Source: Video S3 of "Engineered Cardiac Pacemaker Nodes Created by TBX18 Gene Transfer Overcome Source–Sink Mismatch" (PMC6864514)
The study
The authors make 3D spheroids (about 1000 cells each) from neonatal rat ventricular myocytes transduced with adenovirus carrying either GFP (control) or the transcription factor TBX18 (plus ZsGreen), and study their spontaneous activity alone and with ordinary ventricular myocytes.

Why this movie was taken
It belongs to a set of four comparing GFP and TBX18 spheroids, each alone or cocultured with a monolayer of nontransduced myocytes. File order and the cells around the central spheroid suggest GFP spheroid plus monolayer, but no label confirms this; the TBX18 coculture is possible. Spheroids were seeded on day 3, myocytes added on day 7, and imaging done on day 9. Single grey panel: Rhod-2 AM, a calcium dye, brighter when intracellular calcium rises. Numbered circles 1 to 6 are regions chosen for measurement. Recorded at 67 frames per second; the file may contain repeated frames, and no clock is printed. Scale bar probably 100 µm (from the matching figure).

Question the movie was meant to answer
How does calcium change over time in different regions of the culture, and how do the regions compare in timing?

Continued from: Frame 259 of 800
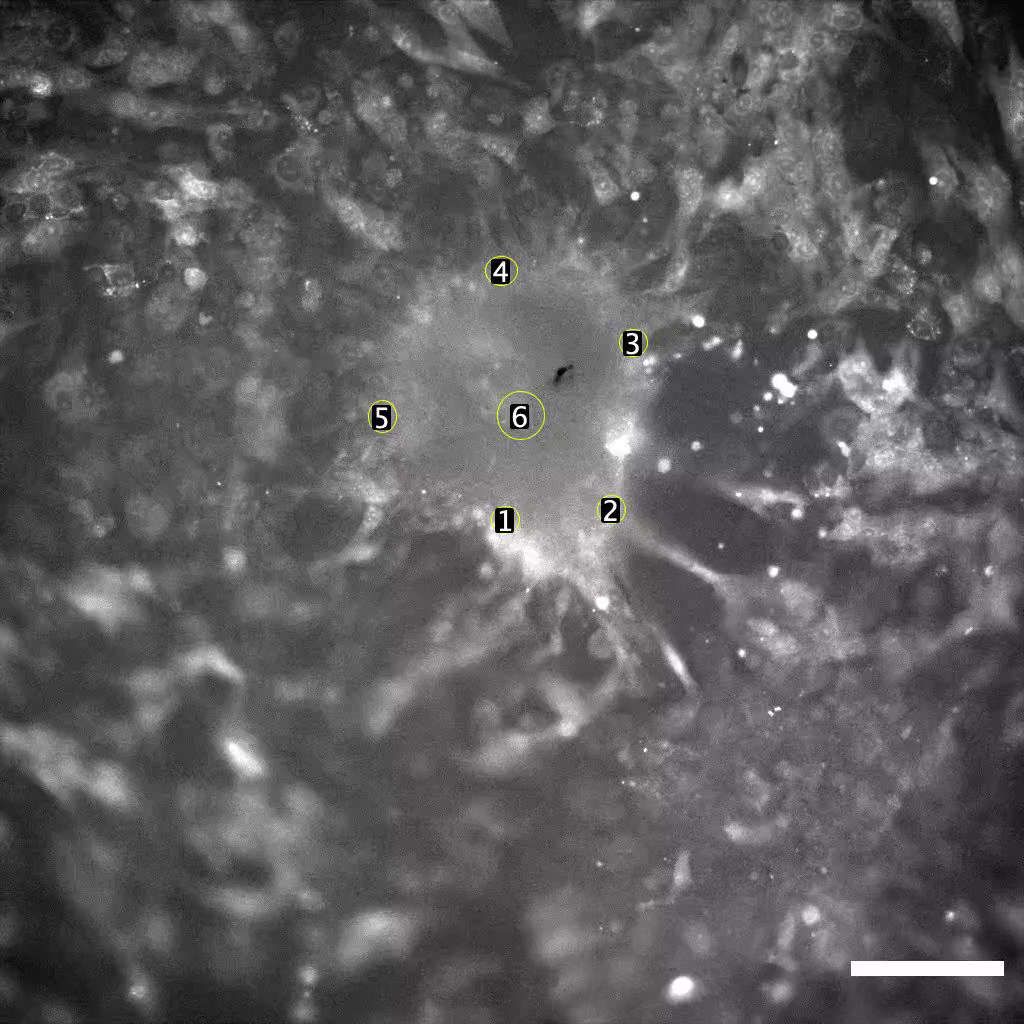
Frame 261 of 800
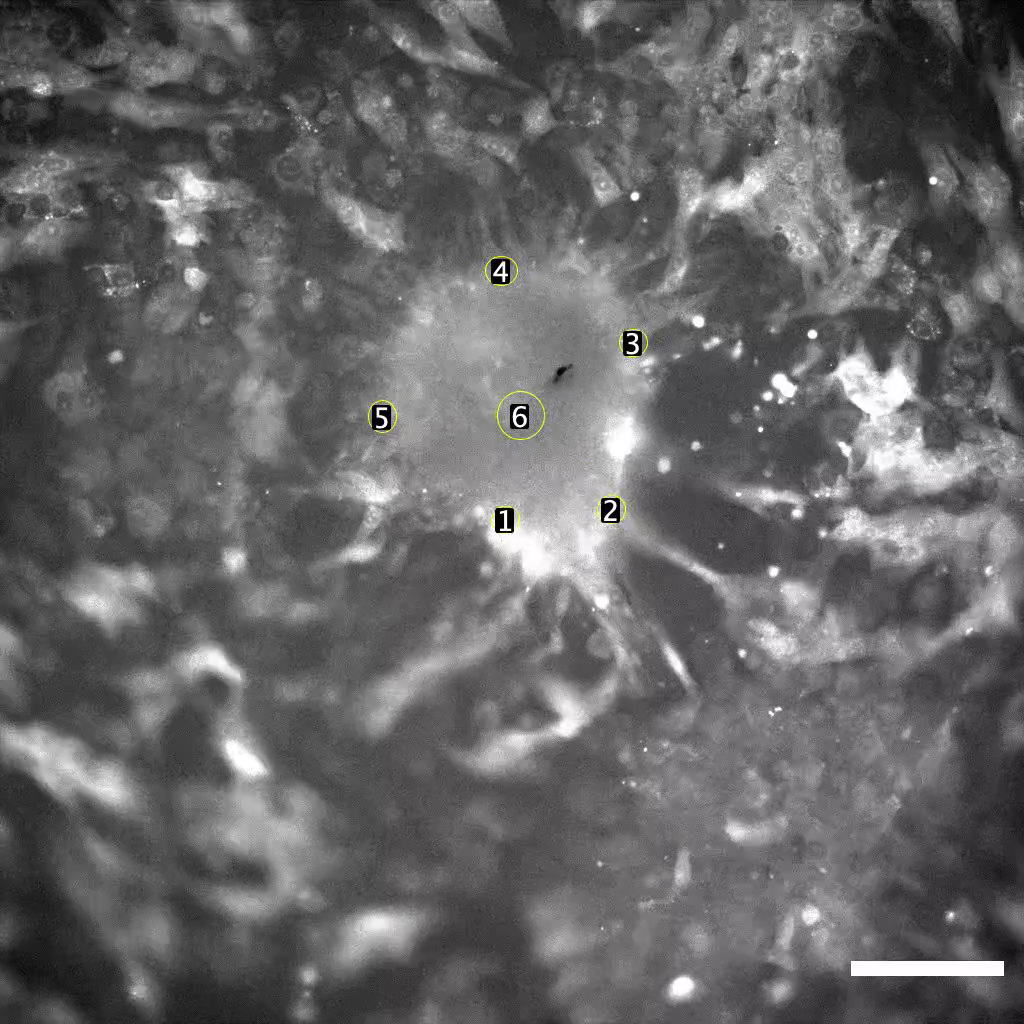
The second calcium transient, which had just begun in the sheet, now engages the whole culture. Within two frames (30 ms, or less if frames repeat) Rhod-2 reaches about 80 to 90% of its peak in the sheet across the gap from regions 2 and 3 and past region 3. The rim regions and core reach about 60 to 90%, with the core as fast as the rim. The sheet beyond region 1 and the sheet past region 5 reach about half to two thirds. The rounded bodies in the gap stay nearly steady.

Because the early sheet was already rising one step earlier while the spheroid was at rest, the sheet leads again, and action potentials have probably spread from it through coupled cells, opening L-type channels and triggering ryanodine-receptor release. The core looks dim only because its rise, about 15%, sits on a bright, thick background. The lead is at most a frame or two, so a source outside the field that reaches the sheet first remains possible.

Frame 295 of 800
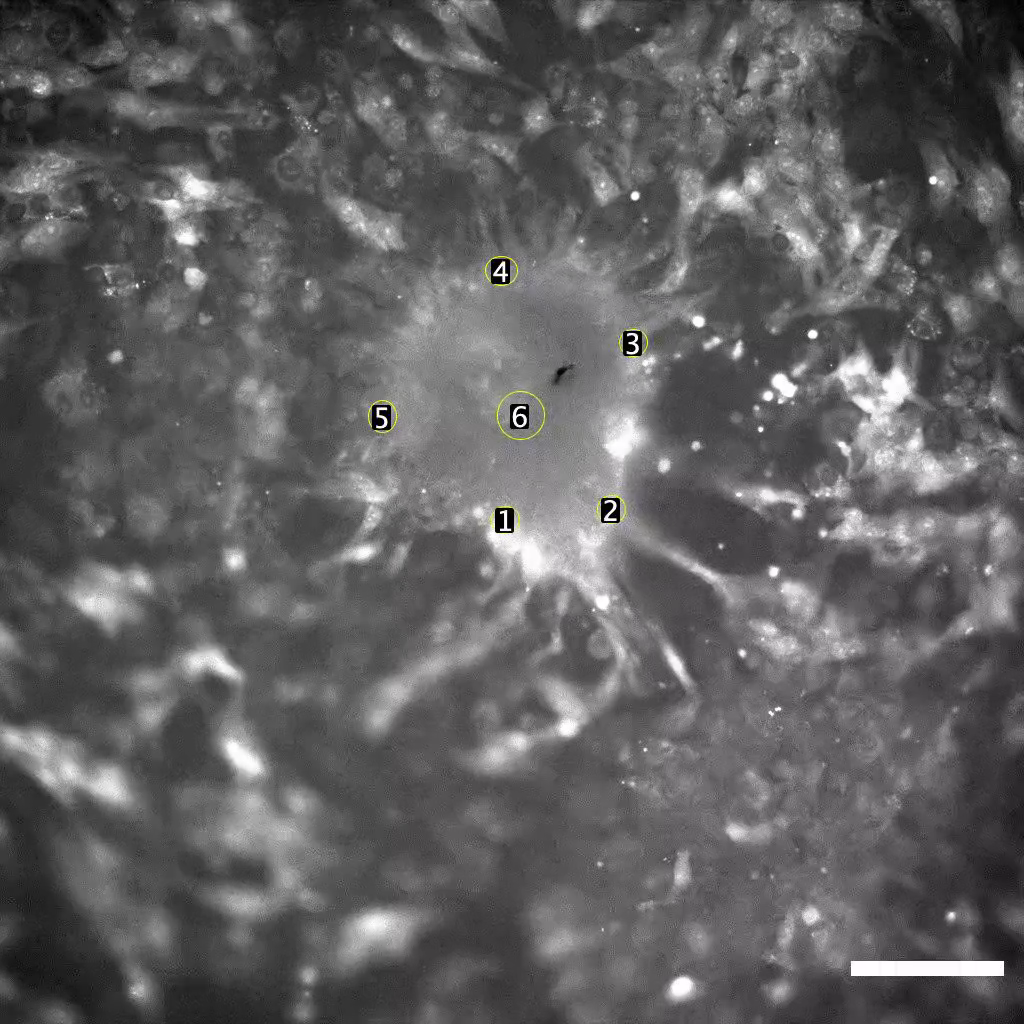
The culture completes the peak of its second transient and is now clearing calcium, in much the same pattern as the first beat. The spheroid reaches its peak first and is down to about an eighth of its rise by the end. The sheet facing regions 2 and 3 peaks a little later and keeps about a third, so the very bright cell there regains internal detail. The sheet beyond region 1 peaks last and still holds more than two fifths.

The far side began rising with the spheroid, so its late peak probably reflects slower ryanodine-receptor release and slower removal rather than a long conduction delay. SERCA and the sodium-calcium exchanger lower calcium over at most about 0.5 s. The transient is also smaller than the first, by roughly 5 to 20% in most sheet cells and less in much of the spheroid. Resting Rhod-2 in the sheet is unchanged, so simple loss of dye does not explain it well. The edge near region 1, the bridges and the core's cleft move by up to about a micrometre and return, showing a twitch. The spheroid adds no separate beat.

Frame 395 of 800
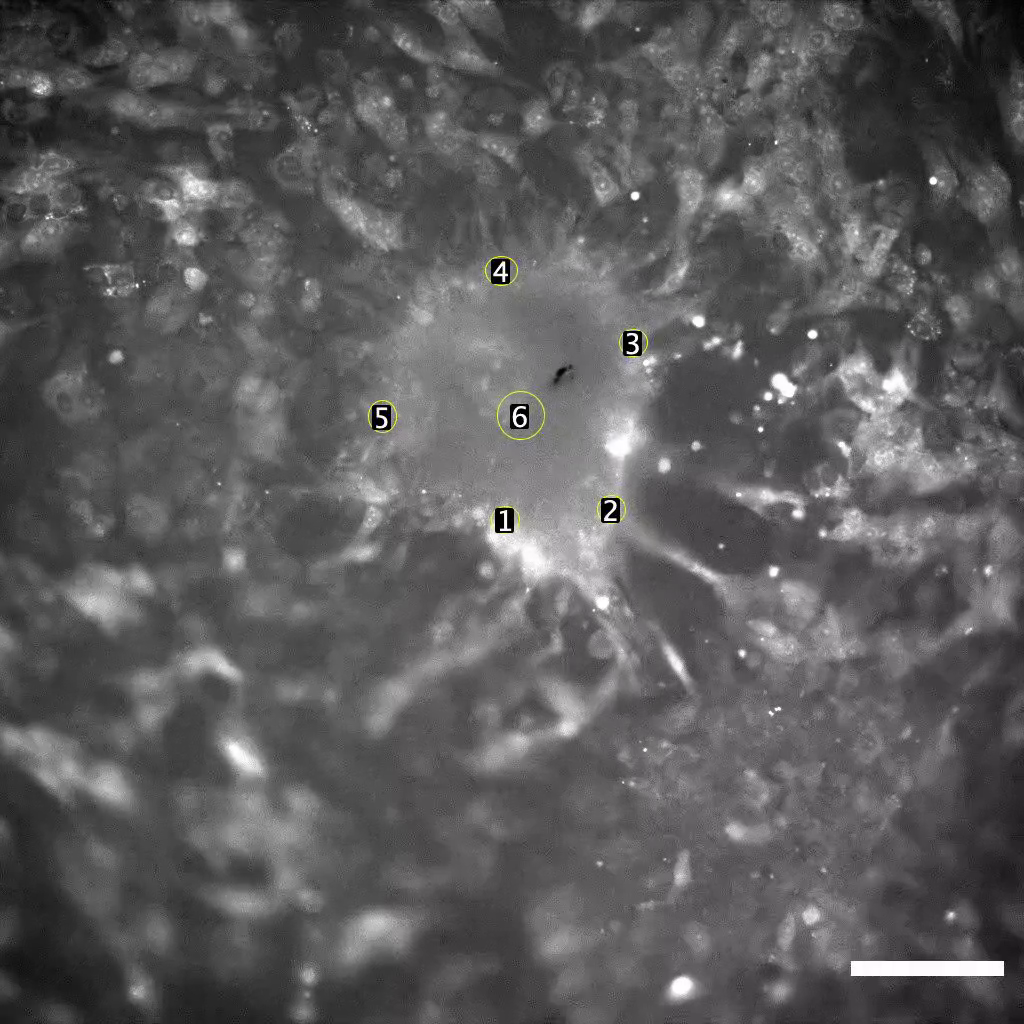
The myocytes finish clearing the second transient and settle back into diastole, with no new upstroke in the spheroid or sheet. Rhod-2 falls by similar amounts in the late-firing sheet beyond region 1 and in the early-firing sheet facing regions 2 and 3, mainly over the first third of the interval, then barely changes. The spheroid falls less because most of it had already recovered.

As after the first beat, the far sheet reaches rest last and the fall slows as it nears rest, fitting SERCA and the sodium-calcium exchanger working on a shrinking calcium load. The far cells return to the resting level they had before the beat, so calcium is probably not building up from beat to beat.

The last upstroke is now at most about 2 s back, so silence is expected if the earlier pause repeats. The spheroid again adds no beat of its own, but this does not separate GFP from a slow TBX18 pacemaker.

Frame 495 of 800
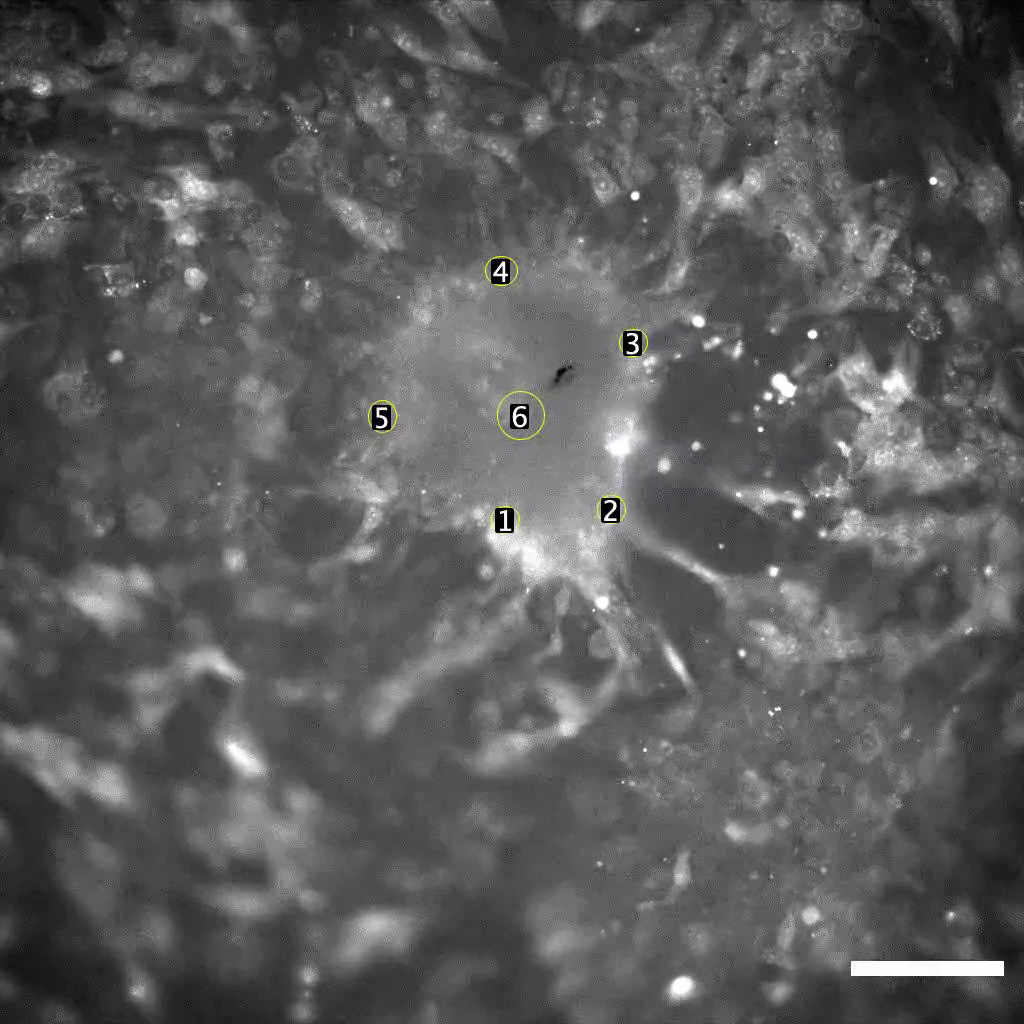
The culture stays in diastole, and the third beat is now slightly overdue. Rhod-2 holds level in the rim, core, bridges and both the early- and late-firing sheet. A transient takes long enough to clear, especially beyond region 1, that one is unlikely to have come and gone unseen. The bridging cells show no twitch, and the cleft near the core keeps its shape.

About 235 frames have passed since the last upstroke, against roughly 220 between the first two, so this cycle is at least 0.2 s longer (less if frames repeat). The trigger is therefore not strictly regular. A weakly automatic myocyte drifting toward threshold, where small differences in channel opening or calcium release can shift the firing time, probably sets this rhythm. In neonatal myocyte cultures generally, such activity is slow and variable.

The spheroid again fails to fill the pause, which modestly favours GFP, but a small delay cannot exclude a slow, variable TBX18 pacemaker.

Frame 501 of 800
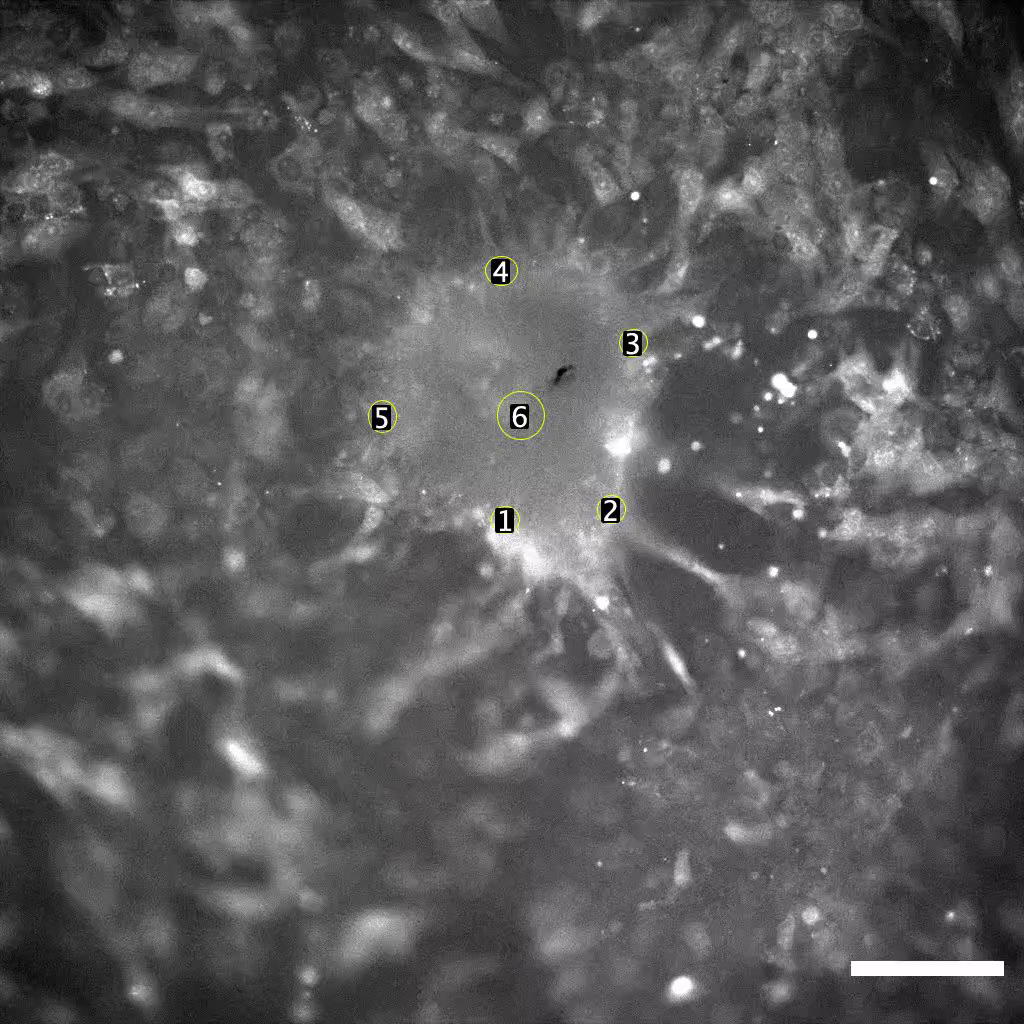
The culture still shows no third beat, and the myocytes remain in diastole. Cell outlines sharpen and grain increases in the sheet, in the spheroid and even in the cell-free gap, so this is a change in video compression rather than calcium release. Rhod-2 is at its resting level in the very bright cell facing regions 2 and 3, in the myocytes past region 3, in the core and rim, and in the late-firing sheet beyond region 1. The bridging cells do not twitch. The slightly fuller look of some cells past region 3 is therefore texture, not the foot of an upstroke.

About 240 frames have now passed since the last upstroke, slightly lengthening the delay. The silence up to this frame, with no slow rise in the spheroid, gives no sign of a pacemaker gathering there, although Rhod-2 would miss a purely electrical drift toward threshold.

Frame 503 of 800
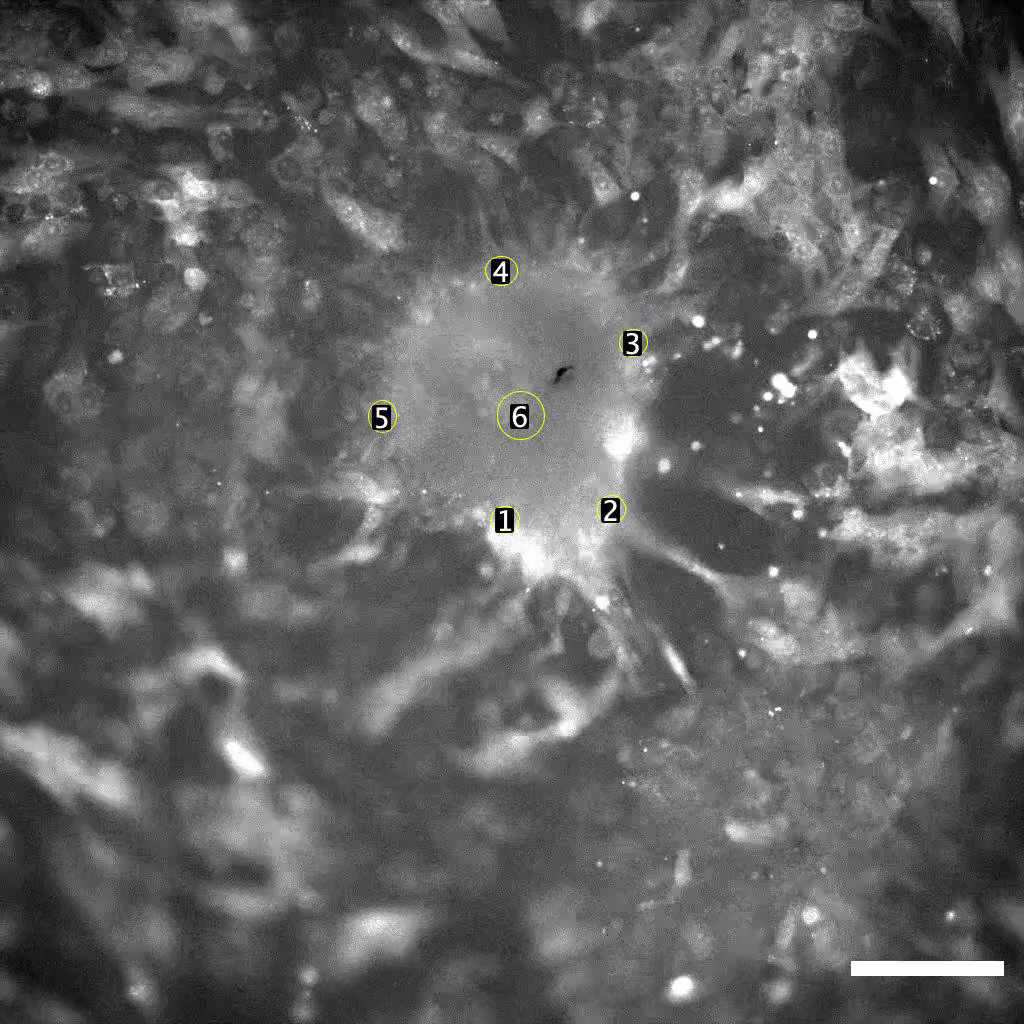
The culture fires its third calcium transient, and the myocytes facing regions 2 and 3 again run ahead. Within two frames, at most 30 ms, Rhod-2 goes from rest to about 70 to 80% of its peak in the very bright cell across the gap, hiding its internal detail, in its neighbours and in the cells past region 3. The core and rim regions reach about 35 to 60% of theirs and the sheet beyond region 1 about 40 to 60%. Region 3, the part of the rim nearest those early cells, is among the slowest. Rounded bodies in the gap barely change, so this is calcium release rather than a lamp change.

The whole upstroke falls between two sampled frames, so the lead appears as a more advanced rise rather than as a separate start. It still favours a driven spheroid, as in the earlier beats, although faster release in the sheet could look similar. The slow region 3 suggests that excitation may enter the spheroid elsewhere, perhaps through the bridges near region 1.

This cycle lasted about 242 frames, up to 3.6 s, against about 218 before, so the trigger is slow and slightly irregular, as in weak automaticity.

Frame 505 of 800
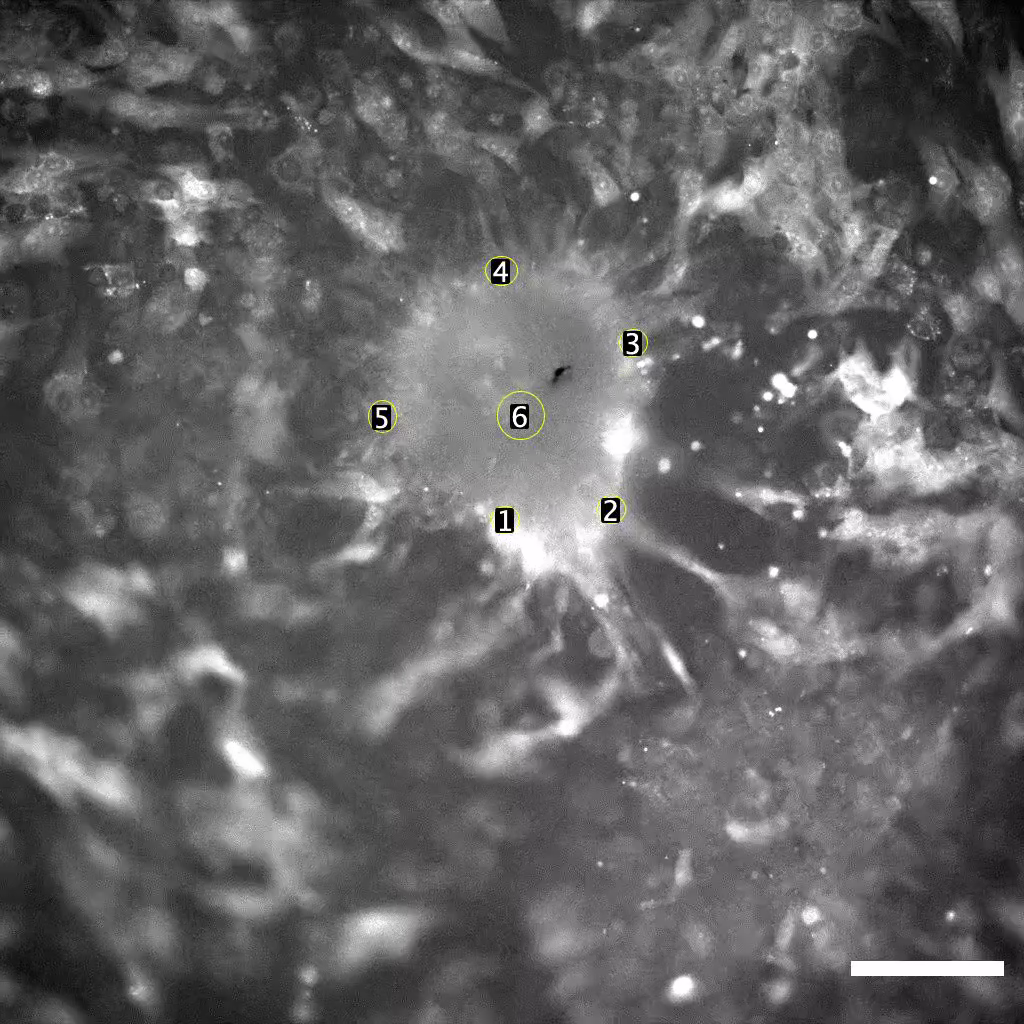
The third transient is now completing its rise in the spheroid, while the early-firing sheet facing regions 2 and 3 climbs only a little further. Over two frames, at most 30 ms, Rhod-2 goes from roughly half to about 80 to 95% of its peak in the core and rim alike, including regions 2 and 3. The sheet beyond region 1 climbs more slowly and reaches only about two thirds. The very bright cell across the gap moves from about 80 to 90%.

This sequence again puts the spheroid slightly behind the sheet, as expected if current from coupled myocytes triggers its L-type channels and ryanodine receptors, although slower release in the spheroid could look the same. The core keeps pace with the rim, so there is no sign that excitation is slow to penetrate the sphere.

The edge near region 1 and the core's cleft have begun to shift by about half a micrometre, while they were nearly still two frames earlier. Contraction is therefore starting a frame or two after the calcium rise, consistent with force lagging calcium.

